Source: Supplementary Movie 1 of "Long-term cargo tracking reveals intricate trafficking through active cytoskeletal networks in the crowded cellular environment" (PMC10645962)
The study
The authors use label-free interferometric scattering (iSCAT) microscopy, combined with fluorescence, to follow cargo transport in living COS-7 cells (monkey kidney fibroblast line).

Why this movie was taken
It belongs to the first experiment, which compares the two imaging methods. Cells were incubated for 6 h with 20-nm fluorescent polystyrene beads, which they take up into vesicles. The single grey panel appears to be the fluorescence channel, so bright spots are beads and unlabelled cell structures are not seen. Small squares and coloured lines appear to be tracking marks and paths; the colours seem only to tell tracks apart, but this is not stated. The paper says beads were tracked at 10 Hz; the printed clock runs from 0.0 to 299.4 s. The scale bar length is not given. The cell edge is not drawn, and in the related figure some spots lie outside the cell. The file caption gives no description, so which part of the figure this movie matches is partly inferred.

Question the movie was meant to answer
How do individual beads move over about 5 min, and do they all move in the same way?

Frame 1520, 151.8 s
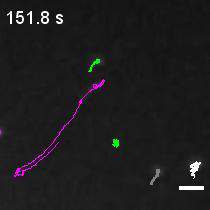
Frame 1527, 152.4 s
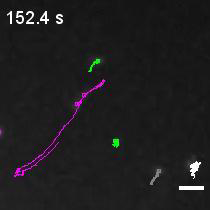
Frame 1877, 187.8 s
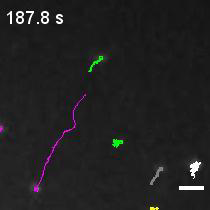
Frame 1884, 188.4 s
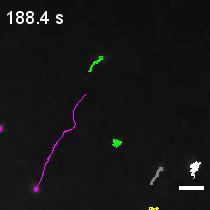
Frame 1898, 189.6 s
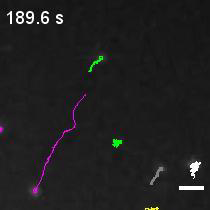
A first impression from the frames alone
Outbound vesicle stalls at nearly the same offset from a creeping bead on both outward trips. Seen: the vesicle is held at about 136.8 s roughly one bar from the uppermost bead, and near-stops at 282.6 s at almost the same offset from it (agreement about 0.2 bar). Between the two stops the bead itself crept by about 0.7 bar, so the stall site moved in the field by a similar amount. Inference: the obstacle and the bead may ride on one slowly moving scaffold, with the hitch set by a structure that moves with it. This would link the slow creep to the fast-run pauses, which the notes treat as unrelated. Going outward the vesicle slows in this neighbourhood; going inward it bursts through the same area, which hints at direction-dependent resistance.

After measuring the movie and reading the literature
Vesicle pauses near creeping bead: probably coincidence
A vesicle that waited about ten seconds near a slowly drifting bead slowed briefly at a similar distance from it on one later trip, but on that trip it slowed as much or more at four other places, and all four measurable spots in the view creep in a similar direction.

A bead-carrying vesicle shuttles along a track passing about 1 um below a slowly creeping bead. The first reader saw it stop at nearly the same offset from that bead on two trips and suggested one moving scaffold carrying bead and obstacle. The decisive test, many pauses compared in both frames with labelled tracks, cannot be run here: there is one vesicle and one pair of trips.

One of the two stops is real. From about 134 to 145 s the vesicle stays 24 px below and 3 px right of the bead, with its halo at the marker. The bead then moves 0.69 um. The second trip passes 1.6 px from the predicted site in the bead's frame, against 7.7 px in the field. That favours the reader.

The second stop is only a slow spell. At 282.6-283.8 s the vesicle still moves at about 0.19 um/s, and four other spells on that run are as slow or slower. A random point on the run lies within 3-5 px of a slow sample 18-42% of the time. The first trip had three stalls. At closest approach to them the second trip moves at 0.57, 0.33 and 0.45 um/s in the bead frame, and 0.24, 0.15 and 0.39 in the field frame, though at larger distances. So the bead frame does not sharpen the pausing at any of three sites.

The directional hint fails. On both opposite-direction passes the vesicle slowed in this neighbourhood: over the same site at 150-151.8 s, before its burst, and less closely at 24-26 s. The trips called outward appear to run towards the cell body (inference).

All four measurable spots creep in a similar direction, at about 0.2 um/min for two of them, within published lamellum flow. The shifts are unequal, and a static feature in Movie 13 of this cell area barely moves, so rigid stage drift alone is unlikely; the recordings may not be simultaneous. Against my reading, this bead's shift aligns the two paths better (5.0 px) than a nearby shift (8.5 px). A locally moving track is therefore plausible. It does not show that a co-moving obstacle causes pauses.

The paper already reports a cargo stopping twice against one visible structure (Fig. 4) and pauses at an obstacle and a junction (Fig. S18). Figs 2 and 3 were not opened. Pauses of about 6 s at microtubule crossings are known.

Verdict: one real pause, one ordinary slow spell, shared creep. Causes are untested; a co-moving obstacle remains possible at about 8%.

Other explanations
1. Track and obstacle both ride a moving scaffold and the obstacle causes both slowdowns (about 8%). For: path alignment, slow spell close to the predicted site. Against: no stop the second time; four equal or slower spells; the 122-128 s stall not reproduced (8.4 px away at 0.57 um/s); one pair only.
2. The track moved with the bead or common flow but pauses are independent (compatible with, and nested in, the best explanation). For: 1.6-2.0 px alignment at two of three stall sites. Against: 8.4 px off at the third; the trips may use different tracks.
3. Rigid stage drift causes the creep (about 25%). For: similar direction in 4 of 4 spots. Against: unequal shifts; in Movie 13 a static feature in the same cell area moved no more than 0.4 px in 110 s, though simultaneity is unknown. The jittering central spot stayed put but has a weak halo (0.9 grey levels against 5.5-11), so it cannot decide.
4. Direction-dependent resistance (<3%). Against: slowing in the other direction in 2 of 2 passes. Fig. 1 also places the cell edge below the marked track, so the trips called outward appear to head to the cell body.
5. Tracking artefact: unlikely for the long pause, since the halo stays with the marker; track breaks do occur near 26 and 152 s.

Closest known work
Nearest, opened: PMC10645962 (source): one cargo stops twice at one visible obstacle. Differs: no creeping reference bead. Left as new: only the unproven idea that the pause site moves with the bead.
PMC5482975 (opened): endolysosomes pause at microtubule intersections; bead-loaded ones 6.0 +/- 9.3 s, then mostly pass. Drift was subtracted with fiducials; no moving-scaffold claim in the passages read.
PMC2535565 (opened): lamellum flow 0.05-2.5 um/min, which includes the creep here; no cargo pausing in the passages read.
PMC7759381 (abstract only): co-movement of microtubules and organelles in frog egg extract.
PMC12937800 (abstract only): run-and-pause transport.

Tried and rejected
The first vesicle tracker locked onto a static magenta spot and the white-bead tracker drifted off. They were replaced by region-limited tracking, compared by eye with frames, and halo positions. Bead increment correlations were weak (grey against green r = 0.14 in x, 0.27 in y), which does not support rigid stage drift but is limited by 2 px markers and a failed white track. The jittering spot was rejected as a stage reference. The registration control recovered (3.4,-2.5) px of an imposed (4,-3), so the Movie 13 test is approximate; two vesicle-like structures there moved 1.0-1.6 px. Searches for repeated pause hotspots gave nothing closer. An earlier draft said five or more comparable slow spells; the count besides 282.6 s is four. It also said the grey bead gives nearly the same correction; the path test does not support that.

